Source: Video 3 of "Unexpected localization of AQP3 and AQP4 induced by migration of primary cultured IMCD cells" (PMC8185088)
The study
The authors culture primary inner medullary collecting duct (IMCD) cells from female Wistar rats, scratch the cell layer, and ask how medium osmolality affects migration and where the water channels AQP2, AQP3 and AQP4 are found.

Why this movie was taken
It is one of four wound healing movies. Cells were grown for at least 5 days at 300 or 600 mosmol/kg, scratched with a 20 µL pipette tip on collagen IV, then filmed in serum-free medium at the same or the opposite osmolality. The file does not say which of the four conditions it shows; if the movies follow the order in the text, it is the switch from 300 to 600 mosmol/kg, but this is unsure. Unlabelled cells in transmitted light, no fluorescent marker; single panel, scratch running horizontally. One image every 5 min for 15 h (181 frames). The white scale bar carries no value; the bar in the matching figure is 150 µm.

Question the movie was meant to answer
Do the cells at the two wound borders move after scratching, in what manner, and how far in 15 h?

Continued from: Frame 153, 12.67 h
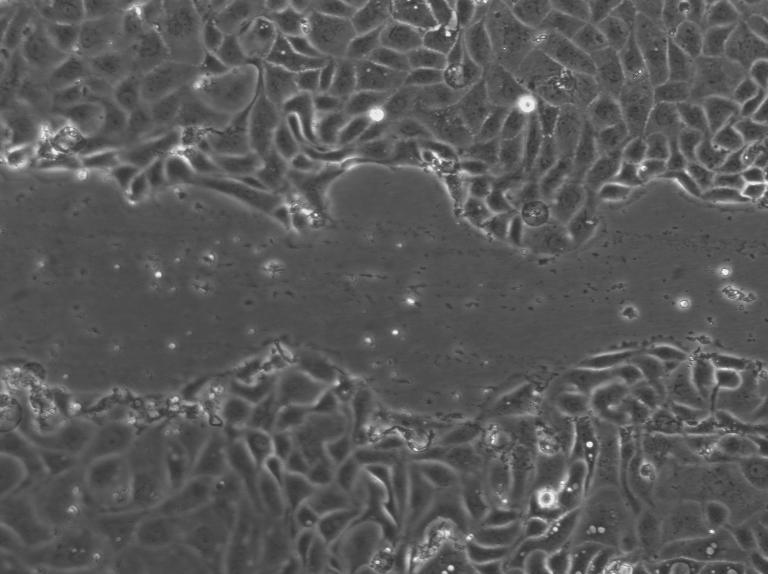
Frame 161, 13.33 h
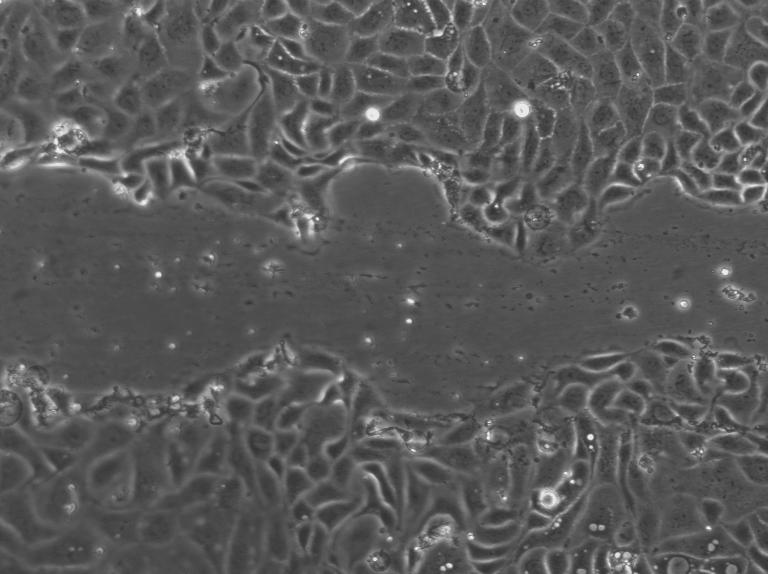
The border cells now rearrange more than they advance. At the left of the upper front, slender cells shift sideways along the wound and grow brighter and more compact, while the point they form moves with them but hardly outward. The small bright body released at the far left keeps gliding along the margin to that point, about 65 µm in 40 min (if the bar is 150 µm). It probably sits on a shortening or flowing cell edge, which fits actomyosin contraction along the margin, though a loose particle towed by one cell is possible.

Next to them, the narrow cells reaching the first granular body flatten and broaden, and a faint thin margin, probably a lamellipodium, appears beyond that body. The lobe around the border sphere largely holds its gains. The sphere stops swelling at about 50 µm and keeps a dark rim and granular contents, as expected of a cell that has lost its contents or of a fluid vacuole, while a neighbour's edges brighten and round up. The arch stays fixed.

In the lower sheet, some cells behind the front brighten and narrow beside a widening flat cell, again without clear closure.

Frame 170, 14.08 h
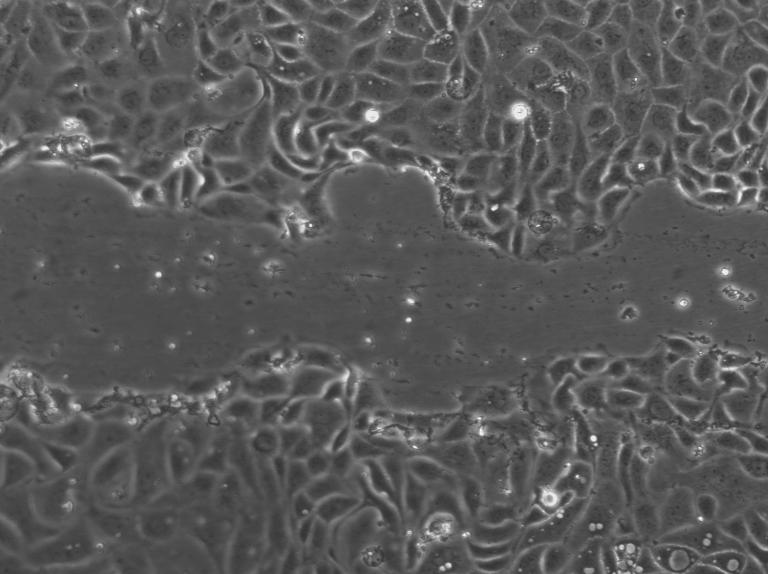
Contraction and reshaping now outweigh advance on both sides, and the gap hardly narrows. On the left of the upper front, slender cells draw their bright edges toward one spot just behind the margin, forming a fan, while the double point beside them compacts into a single tip with a smooth arc running back from it. This fits junctional and marginal actomyosin tightening. The thin margin beyond the first granular body is mostly gone by 13.6 h, so that probable lamellipodium failed too. At the arch's shoulder, a border cell shortens into a bright lens, suggesting contraction or early rounding.

The lobe around the degenerating sphere is the exception: its thin edge broadens and its right flank gains perhaps 10 µm (if the bar is 150 µm). The bright-edged neighbour beside the sphere flattens again, so its rounding was temporary.

On the lower right, elongated border cells pull in and become compact, bright-outlined cells. Left of centre, the remnant flap folds down again, exposing a smooth, continuous living margin.

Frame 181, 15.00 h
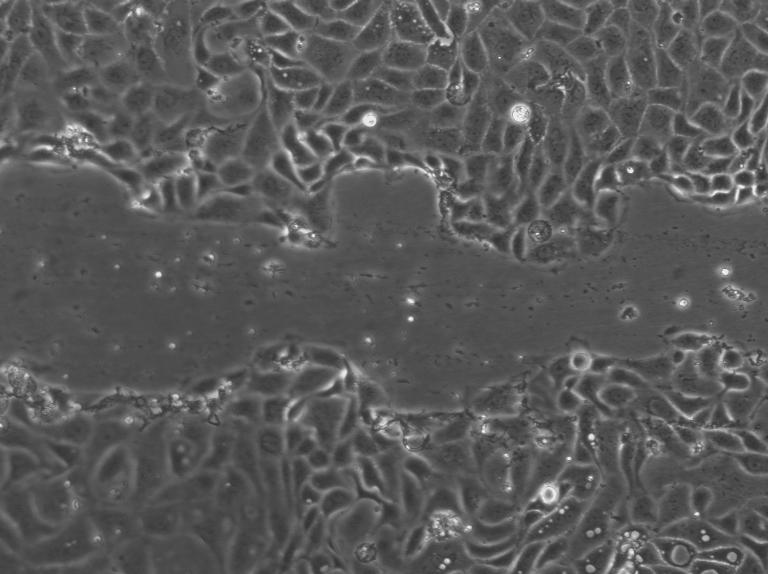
The sheets end the 15 h cohesive but with the wound open: border cells have moved as linked fronts, never as loose individuals, and much of their late activity was reshaping. The upper left is still advancing. The slender fan cells shorten and broaden, and their bright convergence dims, so that contraction relaxes. Beside them a thin margin spans from the tip to the first granular body, which rides forward perhaps 10-20 µm (if the bar is 150 µm). The arch holds, while the curved cells beside it become compact polygons, probably by junctional tightening.

On the lower right, a bright-outlined border cell rounds into a ring by about 14.5-14.7 h and stays undivided. Mitotic rounding or lost adhesion would fit; the recording stops too soon to tell.

The upper border sphere shrinks only slightly, to about 45 µm, and stays round, granular and undivided while the lobe carries it forward. A dead, swollen cell or a fluid-filled vacuole would both look like this. One field of unknown condition cannot attribute the incomplete closure to osmolality.

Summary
Scratching a layer of collecting duct cells frees one side of the border cells, and the layer answers as linked sheets that spread over the collagen and pull followers behind them. Assuming a 150 µm bar, the mean gap narrows from about 600 µm to 430 µm at 4.92 h, 350 µm at 9.17 h and 260 µm at 15 h, so closure slows from about 35 to 15 µm per hour. Stretching supplies much of the early gain: by 4 h upper cells near the border have moved about 75-80 µm, those some 125 µm behind only about 28 µm. The rear rows then catch up, so the sheet shortens again as its front slows. The upper sheet leads until about 4 h, then largely stalls while the lower sheet advances. Protrusions often fail or retract, out of step from place to place, probably because actomyosin contraction offsets lamellipodial traction. Late on, the upper front divides into a lobe that advances strongly and a bay that hardly moves. Interior cells are expelled without visible holes, in the lower sheet near 6 h and in the upper near 8 and 12 h. One probable division, in the lower sheet near 11.2 h, suggests that spreading and migration matter more than proliferation.

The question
Yes, both borders move, collectively and unevenly. Scrape debris stays fixed, so displacement can be judged against it. If the bar is 150 µm, each border advances roughly 95-250 µm in 15 h depending on position. The remaining gap is about 150 µm opposite the upper lobe but 370-390 µm at the bay, and slightly more than half of the wound is closed. No border cell visibly migrates away alone. The 0.00, 4.92 and 15.00 h frames show the distance; 9.17 and 12.00 h show the unequal fronts. The movie answers movement and manner clearly, but distance only partly: the bar is unconfirmed and remnants blur the lower left edge. The other three movies visibly close less, but with one field each and unassigned conditions this does not show an osmolality effect.

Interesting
1. The upper bay holds almost still from 9.17 to 15.00 h while its flanks advance. I am confident of the arrest, not its cause. An actomyosin cable around a recessed edge should pull it forward, and in MDCK gaps recessed stretches close fastest (PMC4510701), so pull from the sheet behind, damaged collagen or weakly motile cells are likelier. Imaging myosin and actin, laser-cutting the rim or the sheet behind it, and staining the collagen would separate these.

2. Interior cells turn granular and become compact bright bodies as neighbours converge (lower sheet 5.9-6.4 h; upper sheet 8.0-8.3 h and 11.4-12.4 h). Apoptotic extrusion that preserves the barrier is likely; crowding could also drive it. A caspase reporter, junction imaging and a permeability tracer would test this.

3. A sphere at the upper border persists from about 6 h to the end, riding forward with the lobe. It stays about 30 µm wide until 10 h, swells to about 50 µm by 12.7 h, roughly three to four times the volume, and loses its bright rim near 12.3 h. This argues against mitosis and for water entry, into a dying cell or a vacuole; which one is uncertain. Membrane, DNA and viability dyes would identify it, and comparing osmolalities or blocking aquaporins would test what drives the swelling.

